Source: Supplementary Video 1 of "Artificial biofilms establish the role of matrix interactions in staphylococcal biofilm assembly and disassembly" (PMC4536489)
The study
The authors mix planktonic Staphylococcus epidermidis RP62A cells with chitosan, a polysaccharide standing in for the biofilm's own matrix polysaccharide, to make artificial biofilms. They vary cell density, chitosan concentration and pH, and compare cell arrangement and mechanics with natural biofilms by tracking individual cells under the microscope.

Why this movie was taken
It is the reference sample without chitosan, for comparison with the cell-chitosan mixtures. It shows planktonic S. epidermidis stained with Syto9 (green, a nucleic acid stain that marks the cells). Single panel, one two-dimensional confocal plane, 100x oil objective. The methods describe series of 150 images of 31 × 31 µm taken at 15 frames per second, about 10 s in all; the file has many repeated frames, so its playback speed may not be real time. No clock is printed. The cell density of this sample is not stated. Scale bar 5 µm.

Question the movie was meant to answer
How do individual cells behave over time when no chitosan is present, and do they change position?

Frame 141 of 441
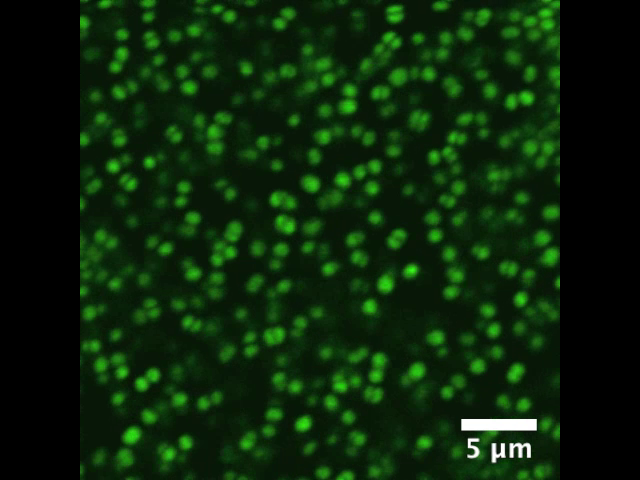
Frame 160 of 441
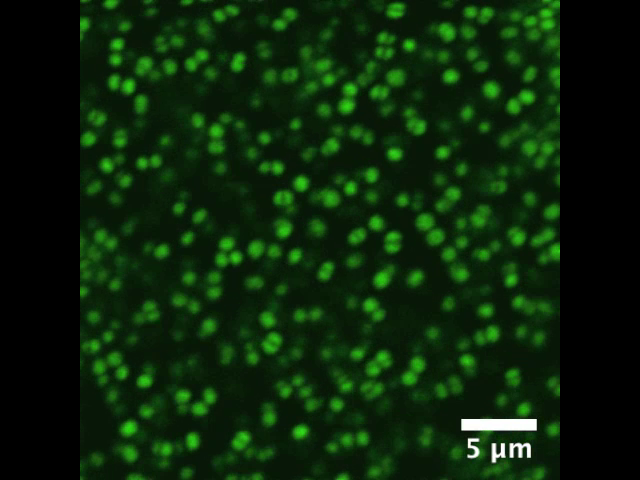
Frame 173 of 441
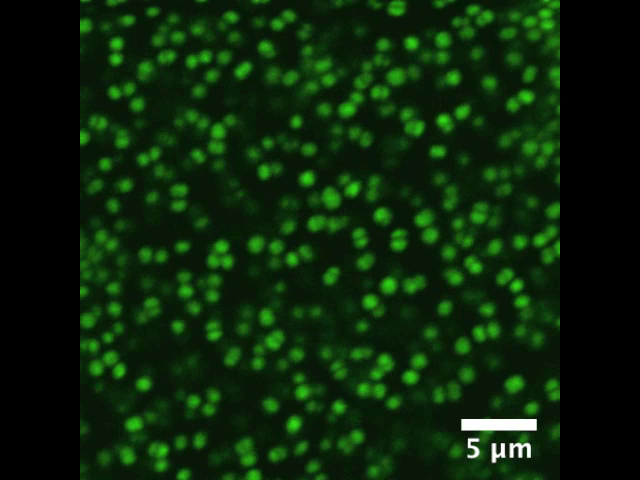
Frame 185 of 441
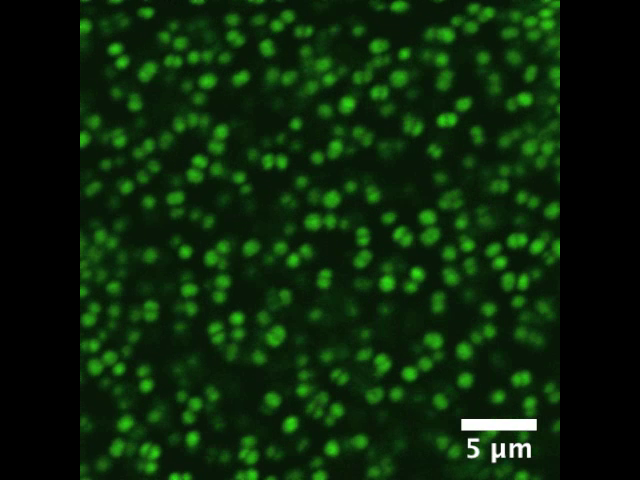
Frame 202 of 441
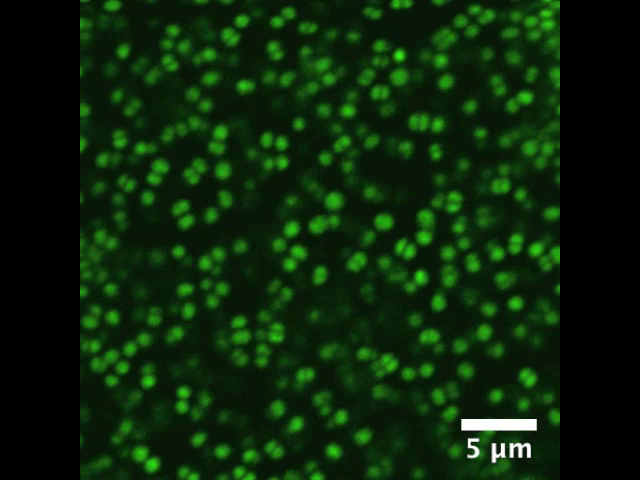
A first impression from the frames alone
A candidate joined cluster lasts about 6 s, moves out and back along one axis, and hardly moves across it. The notes treat this cluster piecewise: a 1.1 µm step, then three quiet intervals. Followed across the contact sheets, what looks like the same large coccus with a partner beneath it is present from about frame 139. Its spacing stays near 1.1-1.2 µm. By eye it sinks about 1 µm in the image plane until roughly 257-266, then moves back and beyond its starting point by about 319-329, a range near 2 µm. Its excursion across that axis is only about 0.7 µm, and it stays in focus. Out-and-back motion on one axis could reflect a flexible leash (residual PIA/PNAG, extracellular DNA or an off-plane contact) or a corridor between slower neighbours. A random walk of one body can also look like this, so this is a candidate. It revises the reading of a free step followed by capture.

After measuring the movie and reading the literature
A joined trio of cocci drifting by chance
One small joined group of staphylococci really does move about 2 µm down and back up, but Brownian motion in a crowded suspension is enough to explain it; its sideways motion is only mildly limited, as in 8 of 48 mobile tracks in the same movie.

The first reader saw a large coccus with a partner beneath it travel out and back along one axis for about six seconds and suggested a leash or corridor. The motion is real, in one cluster of one movie. The file contains exactly 150 distinct images, so it can be followed image by image. It is one object: the upper coccus and the doublet stay 1.36 ± 0.07 µm apart and share their vertical motion (correlation 0.85 per image, 0.97 over ten). It sinks about 1.2 µm until about frame 265 and climbs about 2 µm by frame 323. The range is 2.0 µm along and 0.87 µm across. The 24 stuck cells move by only 0.02-0.03 µm, so this is not drift.

The evidence against pure free diffusion comes first. At lags of 3 to 5 images the centre's displacements are more elongated than isotropic simulation gives (P 0.008-0.04). The upper cell's sideways position looks bounded (P = 0.006), rotation is restricted (P = 0.035) and vertical motion persistent (P = 0.009). These are uncorrected values from one track chosen because it looked elongated.

They do not add up to a leash or a lasting corridor. The whole-path axis ratio is reached by 12-18% of simulated isotropic walks, although it ranks about first or second of 48 mobile tracks in the movie. The lag-5 anisotropy is equalled by 8 of those 48 and by 8 of 31 in Video 2, so mild anisotropy is common there. Along the axis there is no pull to the centre (P about 0.8). That test is weak for soft leashes, but leashes of 0.2-0.3 µm spread never produced the observed range. The three-cell centre shows no sideways centring (P = 0.20). After the upper cell dims, the doublet spreads 1.28 µm across the earlier axis; with 38 images this is support only.

The best reading is a floc of about three cells diffusing in a crowd, about 77% likely. A short-lived cage by neighbours is possible, about 15%. Neighbours' steps correlate weakly with it (0.26-0.28); flow and hydrodynamic coupling were not separated.

The source paper reports near-linear planktonic MSD and says Videos 1-5 contain some flocculated bacteria, whose contribution it subtracted (Figs 3a, 4c). Tethered S. epidermidis on glass vibrates by tens of nanometres. What joins these cells, and whether enzymes would change the motion, is untested. A cage would need many tracked flocs.

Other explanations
1. Transient cage or corridor between slow neighbours, more than ordinary hindrance: about 15%. For: the anisotropy, rotation and upper-cell results above; a stuck cell 2.0 µm away (x 369, y 253) and slow neighbours at 2-3 µm. Against: centre-of-body centring test negative; the doublet later spread 1.28 µm across the early axis, against 0.87 µm for the cluster earlier, so any corridor did not last. Not tested: whether neighbour positions predict where the cluster is stopped.
2. Flexible leash (PIA, eDNA, off-plane contact): about 4%. For: out-and-back path. Against: no centring along the axis; simulated leashes with positional sd 0.2-0.3 µm never gave the observed spread, 0.5 µm gave it in 5%. The slope test is weak: power 0.80 at 0.2 µm, 0.27 at 0.3, 0.11 at 0.5, 0.06 at 0.8, so a very soft leash is not excluded. Enzyme tests cannot be run.
3. Different cells replacing one another: about 3%. Against: continuous images and co-motion. The later period (after frame 350) is less certain: the upper cell leaves focus.
4. Stage drift, scan jitter, repeated frames: about 1%; excluded as cause by stuck cells and 150 distinct images.
5. Faster diffusion along the cluster's own long axis: may contribute; body-frame D 0.10 along, 0.04 across (naive 0.083 and 0.078), one track. It does not explain the return. The 6 other joined pairs show par/perp ratios 0.84-1.69, so it is not general.

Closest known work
Nearest: PMC4536489 (source, opened): same movie; reports flocs in the planktonic sample and near-linear MSD. Left as new: only the track of one floc, with mild anisotropy.
PMC5491521 (opened): S. epidermidis and other cocci adhering to glass by reversible tethers; amplitudes mostly 6-95 nm, 21 nm for ATCC 35984 (which is RP62A, from general knowledge); rare 250-300 nm vibrators relocate by micrometres. It concerns surface-bound cells; this cluster moves micrometres.
PMC3399816 (opened): planktonic S. aureus clusters of about 10 interconnected daughter cells and PIA-dependent aggregates; other species, no tracking of one cluster.
PMC6743020 (not opened): S. epidermidis planktonic aggregates, proteomics.
PMC8076158 (not opened): roto-translational diffusion of anisotropic colloids.
PMC13056362 (not opened): classifying confined or directed tracks is hard because of stochasticity and localization error.

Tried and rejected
Fine detection of the lower body (splits the doublet; coarser detection used). Drift as cause. Leash slope test (weak for soft leashes). Fine-track doublet D of 0.28 µm²/s in x, not used because the tracker can hop between lobes; re-tracked coarsely and checked by eye. Later axis switch as decisive proof: only 38 images of a doublet, anisotropy itself P = 0.04, so it counts as support, not proof. Two degenerate tracks, one in s2 and one in s5, gave meaningless ratios (about 10^5) and were excluded. The first version of this report overstated isotropy; the added lag test corrected it.

